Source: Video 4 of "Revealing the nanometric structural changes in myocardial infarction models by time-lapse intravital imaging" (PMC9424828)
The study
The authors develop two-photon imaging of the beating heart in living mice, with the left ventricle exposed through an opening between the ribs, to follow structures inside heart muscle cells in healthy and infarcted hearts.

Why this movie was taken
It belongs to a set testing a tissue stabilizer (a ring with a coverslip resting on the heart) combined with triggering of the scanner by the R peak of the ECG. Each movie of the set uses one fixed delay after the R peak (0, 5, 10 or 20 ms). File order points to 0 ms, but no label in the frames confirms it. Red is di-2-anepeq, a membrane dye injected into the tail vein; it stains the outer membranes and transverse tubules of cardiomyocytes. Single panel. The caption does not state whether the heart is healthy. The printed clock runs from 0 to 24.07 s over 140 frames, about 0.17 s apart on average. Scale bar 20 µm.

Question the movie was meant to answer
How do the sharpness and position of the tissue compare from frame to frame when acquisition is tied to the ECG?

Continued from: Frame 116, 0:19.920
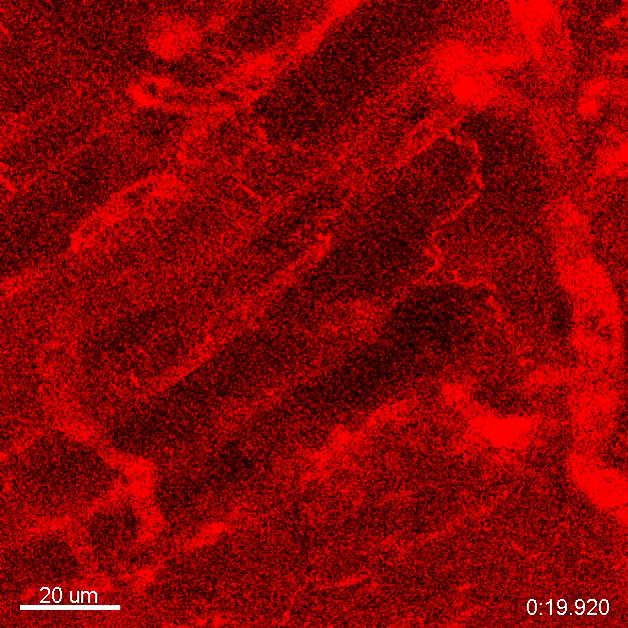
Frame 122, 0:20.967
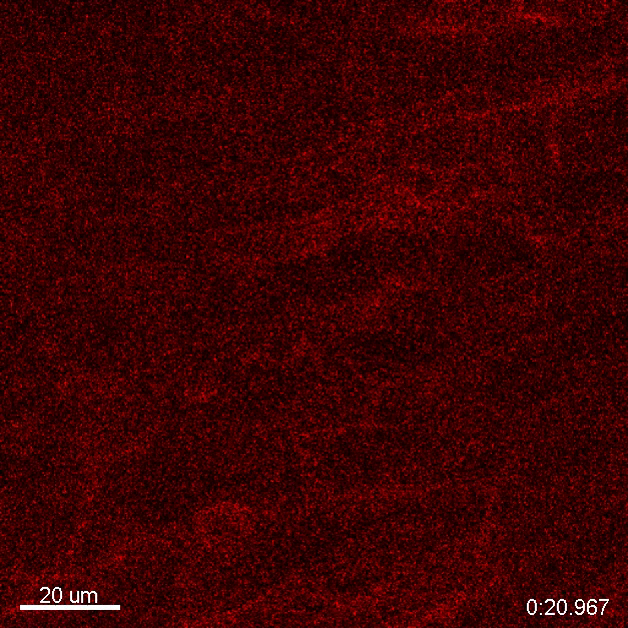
The heart muscle leaves focus for a fifth time, after a breathing-like excursion and then a fast disturbance. The dark myocyte's stepped junction shifts about 11 µm by 20.10 s and 14 µm by 20.27 s, and returns within about 2 µm by 20.44 s. As it moves, the myocyte's sides sharpen while the curved vessel fades, so depth changes too, in step with the 0.5 s rhythm.

At 20.60 s, as the tissue reaches the opposite extreme, the last-scanned third loses its borders. By 20.78 s di-2-anepeq outlines sharp but flatter, closely packed fibres. Shortening should widen myocytes, so tissue moving against the scan explains the crowding better. By 20.97 s only faint bands remain, again suggesting depth displacement.

This smear, flattening and loss repeat the 11.60 to 11.97 s sequence. The last four losses start about 4.5 s apart, which favours a recurring cause over random pushes: a periodic deep breath, or triggers slipping through the cardiac cycle. Frames still arrive 0.16 to 0.18 s apart, so no trigger was plainly missed.

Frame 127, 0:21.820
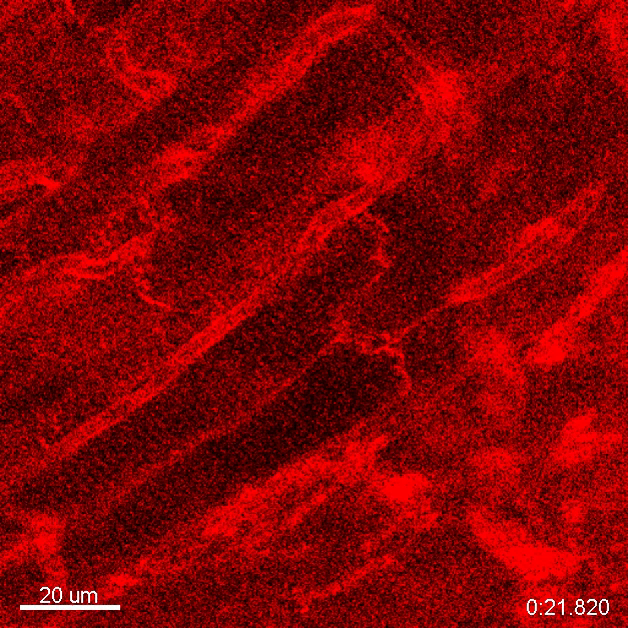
The heart muscle returns to focus in steps, so the fifth complete loss was reversible too. At 21.14 s di-2-anepeq outlines blurred, dim cells that already lie at the usual fibre angle, unlike the flattened, crowded fibres just before the loss; by 21.31 s the myocytes are sharp again. The way back therefore differs from the way out. A fast push followed by slower recoil would do this, but changing trigger timing within the beat remains possible, and these frames cannot separate the two.

Cross-stripes about 2 µm apart appear in several cells at 21.31 s, as after earlier losses, and fit T-tubules.

Position again lags focus. Neighbouring junctions travel about 35 µm obliquely to the fibres by 21.48 s, revealing the dark myocyte and its stepped end. These cells then move together by about 20 µm, mostly along the fibres, and by about 17 µm across them, so the wall has not yet settled.

The junction keeps its steps and the myocyte stays about 13 µm wide, consistent with bulk transport. Brightening vessel segments beside it suggest that depth is also still changing.

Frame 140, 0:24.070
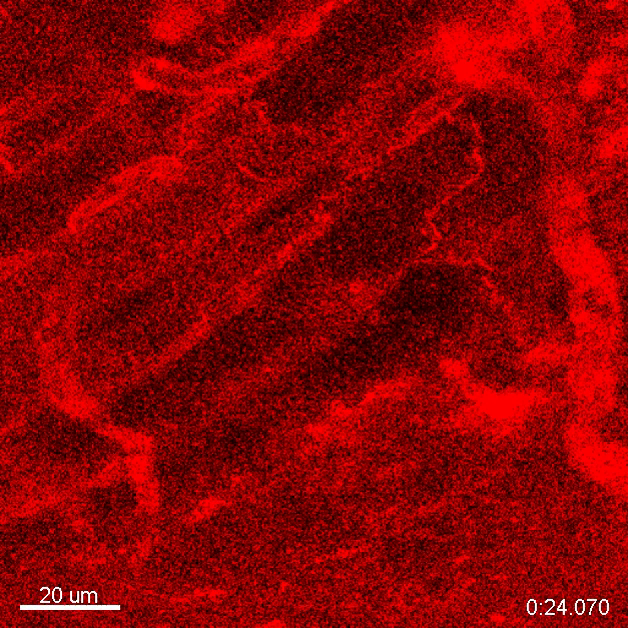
The heart muscle completes its return after the fifth loss, but breathing-like excursions still carry it away. By 22.17 s the dark myocyte and its stepped junction have moved about 26 µm. Outward swings then recur near 22.68, 23.22 and 23.74 s, about 0.5 s apart, supporting ventilation. Between them, at 22.86, 23.38 and 24.07 s, the cells lie within roughly 6 µm of one another, and the last position is only about 5 µm from where they began the movie.

At 22.33 and 23.54 s, near the opposite extreme of the swing, the last-scanned tissue again loses its borders while keeping its signal.

Depth changes too: during outward excursions di-2-anepeq sharply marks the myocytes' sides, whereas near the resting position those blur and curved vessels reappear. These vessels were not in view at the start, so sideways position has recovered but depth has not.

At 23.74 s the dark myocyte looks wider, but its fibres also look steeper and bent, so scanning motion or a different optical section explains this without requiring contraction.

No sixth complete loss is seen; the next, at 4.5 s spacing, would fall after the movie. ECG timing often yields sharp membranes, but does not ensure the same position or depth.

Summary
Cardiomyocytes in the left ventricular wall lie in parallel and join end to end, so excitation and force pass along the muscle. Di-2-anepeq marks their borders, probable intercalated discs and, most clearly just after focus returns, stripes about 2.1 µm apart that fit T-tubules (2.10 to 2.25 µm in living mouse hearts, PMC6126089). The stabilized muscle kept its cellular arrangement but not its place. Neighbouring cells swung together by 10 to 25 µm roughly every 0.5 s, probably with ventilation. Near one extreme of that swing, the last-scanned tissue often lost its borders but kept its signal, at least fourteen times between 3.97 and 23.54 s. Cells almost disappeared five times, near 1.4, 7.3, 12.0, 16.5 and 21.0 s, each for about 0.5 to 0.7 s. Depth displacement explains this better than dye loss. After each loss the cells reappeared displaced and glided back over about 1 to 1.5 s. Vessels came into view later, so the optical section probably changed. The dark myocyte usually stayed about 13 µm wide, giving no clear evidence of shortening.

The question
The movie answers this partly. With acquisition tied to the ECG, most frames are sharp, as at 0, 4.84 and 16.81 s, but position varies from trigger to trigger. The resting place is held better than single frames suggest: the blunt-ended myocyte's junction lies about 10 µm from its start at 4.84 s and about 5 µm at 24.07 s. Depth is not held, since vessels absent at the start stand beside that junction at the end. Sharpness also fails: 11.97 s shows almost no cells, and at 20.60 s borders vanish partway through the scan. Frames always came 0.15 to 0.20 s apart, so no trigger was plainly missed. Without a matched ungated comparison or a confirmed delay, the benefit of triggering, the best delay and the cause of failures remain unknown.

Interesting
First, the last four complete losses start about 4.5 s apart, on top of the 0.5 s swings. Two other movies of this field also lose focus every 4 to 6 s, so the cause recurs. It could be deep breaths or triggers slipping through the cardiac cycle. In another stabilized mouse heart, lung inflation moved tissue mainly in depth, by about 10 µm, and the heartbeat moved it about 30 µm sideways (PMC6079295). Here the swings were largest when the interval before a frame was long, so breathing may also shift trigger timing. Recording ECG, airway pressure and scan triggers together, with brief ventilation pauses, would separate these.

Second, the stepped junction kept its shape through large displacements. It is probably an intercalated disc, whose steps provide end-to-end and side-to-side contact; I am moderately sure. Labelling connexin-43 and N-cadherin in the same tissue afterwards would test this.

Third, one myocyte looks darker inside than its neighbours at 0 and 4.84 s, and probably when recognized later. Poor dye access, focal depth or sparse T-tubules could explain it; T-tubule loss is only a guess. Depth stacks during stable periods, a second membrane dye and calcium imaging would test whether its tubules and calcium release differ.

